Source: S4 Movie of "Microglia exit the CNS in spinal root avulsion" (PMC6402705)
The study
The authors use a laser to injure a spinal sensory root (a model of obstetrical brachial plexus injury) in living, anaesthetised zebrafish larvae at 4 days post fertilization. They film how phagocytic cells, microglia (resident in the central nervous system) and macrophages (outside it), behave afterwards.

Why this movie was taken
To follow cells over most of the animal rather than only at the injury. Larvae are Tg(pu1:gfp);Tg(sox10:mrfp): green marks both microglia and macrophages, so colour alone does not separate them; red marks sox10-expressing glia and neurons, including those of sensory and spinal nerves. Adjoining confocal fields, tiled from brain to tail, are stitched into one long strip, so seams are visible. The brain end appears to be on the left, but this is not labelled. The yellow box marks the injury site; the white circle marks a microglial cell chosen by the authors. The printed clock (apparently hours:minutes) runs from 00:00 to 23:20, about 5 min per frame; playback is 10 frames per second. No scale bar is visible.

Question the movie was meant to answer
Where along the animal, if anywhere, does the marked cell go over about a day after the injury?

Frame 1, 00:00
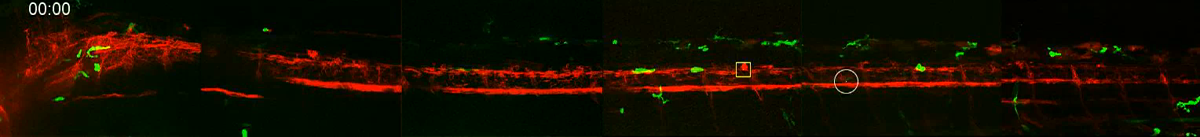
The system is the larval nervous system and its phagocytes, just after one sensory root has been damaged. Dorsal root ganglion neurons normally send axons through this root into the dorsal spinal cord, crossing a glial boundary between the peripheral and central nervous systems. From other work, microglia survey and clear debris on the central side of that boundary, while macrophages patrol the periphery; injury can draw in both. The experiment asks whether a microglial cell responding to the root stays local, returns to its starting place or travels farther.

sox10:mRFP outlines the neural axis from the brain into the tail. The dorsal network and the long, intense ventral tract are probably the two axon and glial tracts of the cord itself, because fine spinal nerves leave from the ventral tract's lower edge; a thinner, more ventral strand near the hindbrain is a better candidate for the lateral line nerve. The box, at the level of the dorsal tract, holds a compact mRFP-positive body with no counterpart in neighbouring segments, so it is more probably injured root or glia than a ganglion, which lies about 18 µm from its entry zone in younger larvae (PMC6362287). No phagocytes have gathered there. pu1:GFP-positive cells are scattered singly, in the brain, along the cord and dorsal to it; those at cord level may be microglia, but overlap in projection is not proof. The circled area, tailward of the injury, holds only very faint GFP, so the marked cell is dim. The hindbrain–cord junction is almost free of phagocytes, giving a useful baseline for any later passage.

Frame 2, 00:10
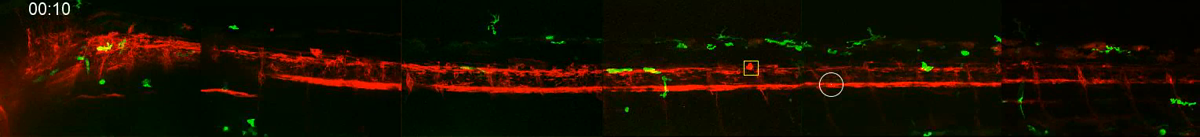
Phagocytes are already moving along the cord, but none touches the injured root ten minutes on. Two elongated pu1:GFP-positive cells on the dorsal cord, headward of the injury, have both moved headward relative to the boxed root, by roughly half a segment and one segment, while staying elongated along the tract. Such fast axial gliding suggests cells with an established front rather than stationary sentinels. The boxed site keeps its compact mRFP-positive body, with no GFP-positive cell against it.

Several GFP-positive cells dorsal to the cord have changed outline or position, and one below the cord now stretches into a thin vertical form across the ventral cord tract. Extending and retracting actin-driven processes would produce such changes, and outside the cord these cells are more probably macrophages than microglia.

The authors' circle now lies closer to the injured root, which suggests that the marked cell is approaching, but no distinct GFP-positive cell is resolved inside it, so its movement cannot be confirmed yet. The fuller mRFP cord and nerve in places probably reflects a shift in position or focus, not new axons or glia.

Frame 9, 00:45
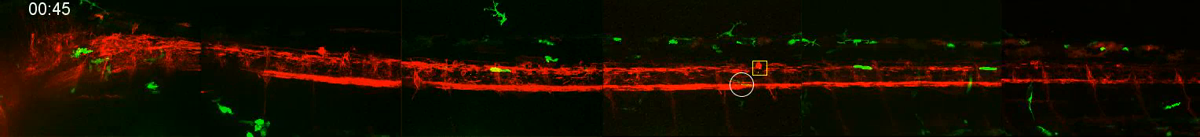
Phagocytes at spinal cord level are actively travelling along the cord's axis, and none has settled on the injured root. The two elongated pu1:GFP-positive cells headward of the injury keep gliding one behind the other along the dorsal cord toward the head, passing fixed mRFP landmarks. Their path along the tract suggests guidance by longitudinal axons or glia, though overlying macrophages remain possible. A slender GFP profile spans the root and the ventral tract at 00:25 only, a contact of minutes at most.

Tailward of the injury, one compact GFP-positive cell resolves by 00:20 into two elongated bodies that then separate steadily along the dorsal cord, one toward the injury and one toward the tail. That fits division, or two overlapping cells parting.

The authors' circle passes below the root by 00:35 and is now slightly headward. A faint, elongated GFP-positive streak on and just above the ventral tract moves with it, so the marked cell's bypass no longer rests on the tracking alone. The mRFP body in the box persists. A thin ventral strand near the hindbrain fades, and probably left focus rather than degenerated.

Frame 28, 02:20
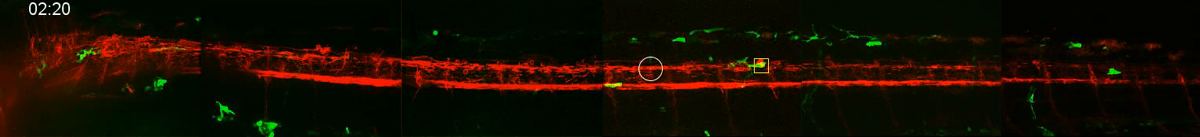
The injured root now has phagocytes passing through it and one extending processes beside it. The body that separated headward from its partner reaches the root by 01:10, glides past by 01:15 and slows headward of it. Meanwhile one of the earlier headward pair reverses in the anterior cord near 01:10 and travels tailward. These two meet end to end at about 01:55, just where the marked cell has paused. By 02:05 one cell leaves tailward along the dorsal cord and the other drops to the ventral tract and goes headward. They may have turned on contact or slipped past each other; the frames cannot separate these. The tailward one overlaps the root's mRFP body at 02:20, apparently in transit.

A different, branched pu1:GFP-positive cell comes down from dorsal tissue from 01:45 and extends processes along the headward side of the root by 02:05–02:20. Damage signals such as extracellular ATP could recruit it, but no engulfed mRFP is resolved.

The circle moves headward until about 01:25, with a faint elongated GFP-positive cell inside it, then stalls, and the cell becomes hard to resolve.

In the hindbrain, a GFP-positive cell moves ventrally with overlapping mRFP by 01:35, possibly ingested material.

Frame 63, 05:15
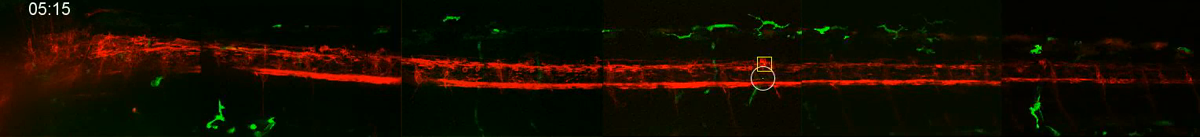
The injured root keeps one phagocyte nearby for nearly three hours, while others pass through. The elongated cell that overlapped the mRFP body at 02:20 emerges on the tailward side by 02:25 and glides on along the cord, meeting at about 03:10 another elongated cell coming back from the tail. The branched cell stays. From 02:30 it stretches from the root's headward side across the ventral tract, and until about 05:10 it repeatedly lengthens, branches and retracts, sometimes lying along the dorsal cord and sometimes mostly below the tract. Its reach below the cord makes a macrophage more probable, and its persistence fits retention by damage cues. The mRFP body remains but looks less compact.

The authors' circle stays paused until about 03:55, then moves tailward with a faint GFP-positive streak inside it at 04:15–04:25. It crosses the root at 05:00 and meets an elongated phagocyte travelling headward along the cord at 05:10, just tailward of the root. By 05:15 it has turned back. Contact may have reversed the marked cell, although one coincidence cannot show cause.

Meanwhile, a GFP-positive brain cell travels tailward within the mRFP network from 03:20 and reaches the end of the hindbrain by 05:10, so phagocytes there are mobile too.

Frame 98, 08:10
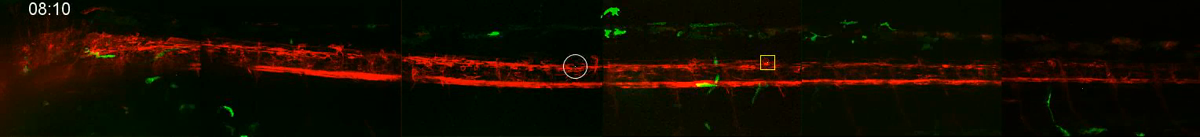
The marked cell, if the authors' tracking is right, is patrolling back and forth along the cord rather than settling at the damaged root. The circle leaves the root headward straight after 05:15, pauses between 06:15 and 06:50, advances again until about 07:40, then turns tailward by 07:50. A faint elongated pu1:GFP-positive streak travels inside it during the first run, which supports the tracking. Such stop-and-reverse travel suggests repeated repolarization of a searching cell rather than steady attraction to one source.

The injury site itself is changing: the compact mRFP body shrinks to roughly a third of its earlier area between 06:00 and 08:00, while neighbouring cord stays nearly as bright. Clearance or breakdown of damaged root would produce this, though no phagocyte is seen removing it, and local focus remains possible.

Below the root, an elongated phagocyte glides tailward along the ventral cord tract from 07:15, stops beneath the injury by 07:40, sends a process up toward it at 07:50, then returns headward by 08:10. That is a short, directed inspection. Its position within the cord's outline allows either a microglial cell or an overlying macrophage. A slender profile below the tract recurs at one place, perhaps a vessel.

Dorsal to the cord, bright, compact phagocytes gather headward of the injury by 07:40–08:10, so they are not converging on the root. GFP-positive cells also recur within the hindbrain network, but none is shown to be the marked cell.

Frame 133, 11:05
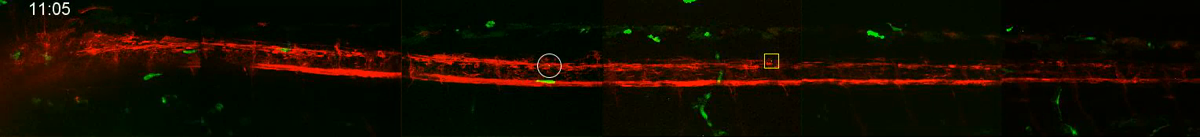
The marked cell, if the authors' tracking is right, ranges along the anterior trunk cord between the injured root and the hindbrain without returning to the root. The circle runs quickly headward to 08:55, backs up by 09:10, and reaches its most headward point, about six segments from the root, at 09:45–10:10. It then runs tailward to 10:35, slips headward again until 10:50 and resumes tailward by 11:05. Repeated reversals fit a motile microglial cell repolarizing as it searches.

The ventral cord tract carries its own traffic. The phagocyte that had inspected the root keeps gliding headward, overtakes the circle at about 08:55 and continues toward the hindbrain. Another comes from the tail at 09:25, passes below the root at 10:00 without stopping and is several segments headward by 10:30. A third, moving tailward, passes beneath the circle at 11:05, so it is not the marked cell. Phagocytes thus move past each other in both directions, and whether they are microglia inside the tract or macrophages over it is unresolved.

Just headward of the root, slender pu1:GFP-positive profiles flicker for hours along one fixed dorsoventral line, most plausibly cells in or along an intersegmental vessel. The dorsal phagocyte cluster disperses after 09:10. No phagocyte settles at the root, where only a small remnant of the mRFP body is left.

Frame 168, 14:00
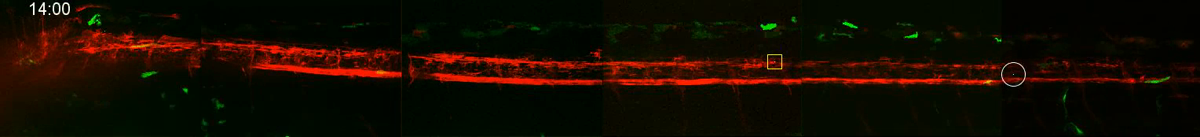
The marked cell, if the authors' tracking is right, now makes its longest one-way run so far: the circle travels steadily tailward from 11:05, passes just below the injured root between 12:15 and 12:20 without stopping, and slows after 13:00 well into the tail. Going straight past the root suggests that damage cues no longer hold it, if they ever did. Sustained polarity along the cord would explain such a run.

Several brighter phagocytes share this path and are not the marked cell. An elongated pu1:GFP-positive cell leaves the anterior cord at 11:30, moves tailward faster than the circle, passes below the root at 12:20 and overtakes the circle by 12:30. A small body on the ventral tract touches the circle's tailward edge at 13:00 and has slipped to its headward side by 13:05. At 13:45–13:50 a faint elongated cell lies on the circle's tailward side and then pulls ahead, either the marked cell outpacing its mark or a neighbour displaced by its arrival.

On the ventral tract another phagocyte passes below the root tailward at 11:30, turns just beyond it and passes back headward by 11:45, again without lingering. The blurred GFP beside the root at 13:00 is an out-of-focus cell gliding by. Little of the original compact mRFP body remains.

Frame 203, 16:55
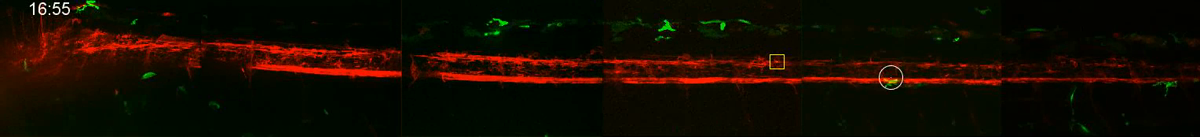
The marked cell, if the authors' tracking is right, ends its tailward run and turns back toward the injury. The circle moves farther into the tail until 14:30, about five segments from the root, reverses by 15:00, barely shifts until 16:25, then covers roughly half the distance to the injured root by 16:55. A long pause before a fast run suggests a cell that loses polarity, then rebuilds a front facing the head; whether damage cues or random search set that direction is unknown. No pu1:GFP-positive cell is resolved moving with the circle here. The bright cell inside it at 16:55 is another one: it was branched on the dorsal cord, dropped to the ventral tract by 16:40 and stayed while the circle passed over it.

A phagocyte leaves the hindbrain and enters the cord. It lies in the hindbrain network at 14:30, crosses the junction at 14:45–14:50, and glides along the dorsal cord to within about two segments of the injury by 15:40. Brain and cord phagocytes therefore belong to one mobile pool, at least in part. On its way it passes an elongated cell moving headward, which had gone by just below the root at 15:05 without stopping.

At 16:25 a slender phagocyte reaches from the root across the tract for one frame only, perhaps passing along a vessel.

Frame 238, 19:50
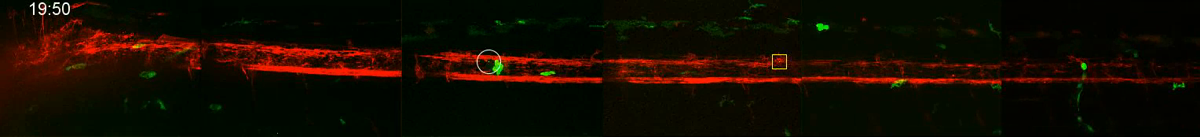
The marked cell, if the authors' tracking is right, makes a sustained return run toward the head. The circle meets the injured root at 17:25, has left it by 17:35, and continues into the anterior trunk cord, where it stands still from 19:10 to 19:35 and then barely advances. Passing the root again without a visible stop favours persistent polarity along the cord over attraction to lingering damage cues. A faint elongated pu1:GFP-positive profile lies in the circle at 18:10–18:20, but another faint cell comes tailward to the same place, so the match is uncertain.

The bright cell on the ventral tract, tailward of the injury, stays there throughout, showing that some phagocytes hold position while others range widely. The bright cell at the circle's edge at 19:50 came from dorsal tissue: it descends from 19:20, crosses the dorsal cord at 19:30 and spreads next to the stationary mark. It is probably a macrophage, and projection cannot show whether they touch. An elongated cell also passes the circle tailward at 19:40.

Slender phagocytes span the root and tract at 18:50 and 19:15, each for a single frame. A faint elongated cell moves headward through the anterior cord from 17:40, crosses the hindbrain–cord junction by 18:40 and reaches the hindbrain edge by 18:55, so traffic between cord and hindbrain runs both ways over the day.

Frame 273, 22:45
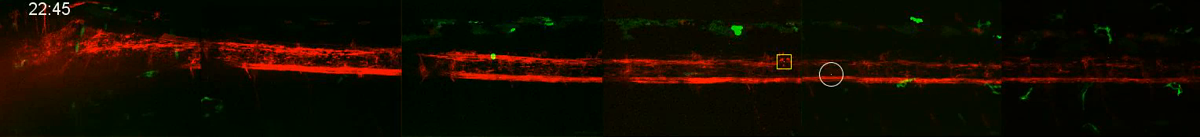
The marked cell, if the authors' tracking is right, reverses again and makes another long tailward run past the damaged root. The circle edges headward until 20:10, turns, moves tailward by 20:50, slows until 21:25, then travels at a nearly even pace, passing below the root at 22:30. The stall before this run fits loss and rebuilding of cell polarity, and another pass without a visible stop argues against strong retention by damage cues. No pu1:GFP-positive cell is clearly resolved inside the circle.

A brighter elongated phagocyte makes the same journey first and much faster: it sets off from beside the circle before 20:00, passes just below the root at 20:30 and is several segments into the tail by 21:00. A second moves the other way along the ventral tract, passing the root at 20:35 and the circle at about 21:25. Rapid, two-way travel past the injury is thus a general behaviour of these cells, not a peculiarity of the marked one.

The bright cell at the circle's edge at 19:50 drops onto the ventral tract by 20:00, extends short processes there while the circle leaves, and is gone by 22:00. Having come from dorsal tissue, it is probably a macrophage. A small GFP-positive cell appears above the cord at 21:15, reaches its dorsal edge by 21:45 and stays there, rounded; whether it entered the cord or overlies it is unresolved. The injury site, now only specks of mRFP, has no lodged phagocyte.

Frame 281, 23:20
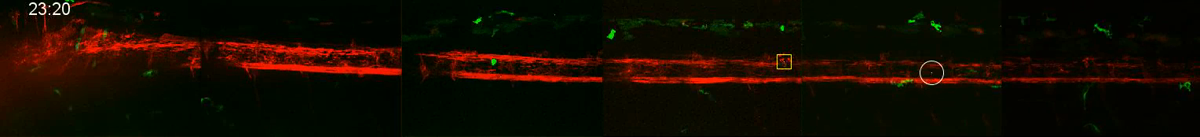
The marked cell, if the authors' tracking is right, keeps travelling tailward and ends the day well past the injured root, on the same side where it began. The circle slows toward 23:00, then covers its longest five-minute step by 23:10 before easing, which fits bursts of protrusion rather than smooth gliding. It passes over a pu1:GFP-positive cell on the ventral cord tract that stays put, as that cell has since 16:45; whether this is a resting microglial cell or an overlying macrophage is unresolved. Over the day the tracking suggests repeated long-range patrol, from about six segments headward of the injury to about five tailward, not residence at the wound, though whether the cell remained inside the cord is unresolved.

The rounded cell on the anterior dorsal cord shifts slightly ventrally after 23:00 and lengthens, resuming motility; projection still hides whether it has entered. An elongated phagocyte also moves headward along the dorsal cord from 23:05 to 23:10. Above the cord, a bright phagocyte alternately stretches and rounds as it crawls tailward until 23:05, without descending to the root.

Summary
A spinal sensory root links peripheral sensory neurons to the cord across a glial boundary. Microglia normally clear debris on its central side and macrophages on its peripheral side; pu1:GFP marks both. No phagocyte touched the injured root at first. Elongated cells then passed it at 01:10 and 02:20 without staying, while a branched phagocyte, probably a macrophage, came down beside it by 02:05 and remained until about 05:10. Later contacts were brief. The compact mRFP body at the injury kept its size until about 05:00, then shrank to roughly a third by 08:00 and to specks later, while neighbouring cord dimmed much less. That fits breakdown or clearance of damaged root or glia, but its removal was not seen.

The marked cell, a faint elongated profile visible in parts of the movie and otherwise known from the authors' circle, alternated runs, stalls and reversals. It passed the root headward by 00:35, returned by 05:00 and turned back at 05:15, patrolled headward until about 11:05, ran far tailward until 14:30, headward from 16:25 to 20:10, and tailward again to 23:20. This fits a cell repeatedly rebuilding its polarity. Other elongated phagocytes sped both ways along the dorsal and ventral cord tracts. One crossed from hindbrain to trunk cord between 14:30 and 15:40, and another crossed from cord to the hindbrain edge by 18:55.

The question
The marked cell, by the authors' tracking, travels widely along the trunk in both directions, from about six segments headward of the injury to about five tailward, passes the injury six times and does not settle there. Its longest stay near the root is about half an hour, at 04:45–05:20. It ends well tailward of the root, farther into the tail than where it began. The circle does not enter the brain.

The movie answers this partly. A faint cell moves with the circle clearly at 00:45–01:30 and intermittently until about 13:00, but it is not resolved during the tail pause (14:00–16:40) or the last run, so continuity there rests on the tracking. The shared pu1:GFP label and projected depth leave its microglial identity, and whether it stayed within the cord, unproven.

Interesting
1. Contacts coincide with changes of course: two elongated cells meet at 01:55 and part, and the marked cell turns back within five minutes of meeting another at 05:10. Contact may redirect phagocytes. Confidence is low, because cells also pass each other without turning. Removing one partner before contact, or comparing turning rates with and without contact in three dimensions, would test this.

2. Phagocytes cross the hindbrain–cord junction in both directions. Confidence is high for the passage in projection, but low for any link to injury. Photoconverting hindbrain phagocytes, with uninjured larvae as controls, would show whether injury increases this exchange.

3. A hindbrain phagocyte overlaps mRFP as it moves ventrally at 01:35, and may carry ingested neural or glial material. Confidence is low, since overlap in projection looks similar. Optical sections with a phagosome marker, compared with uninjured larvae, would distinguish these.

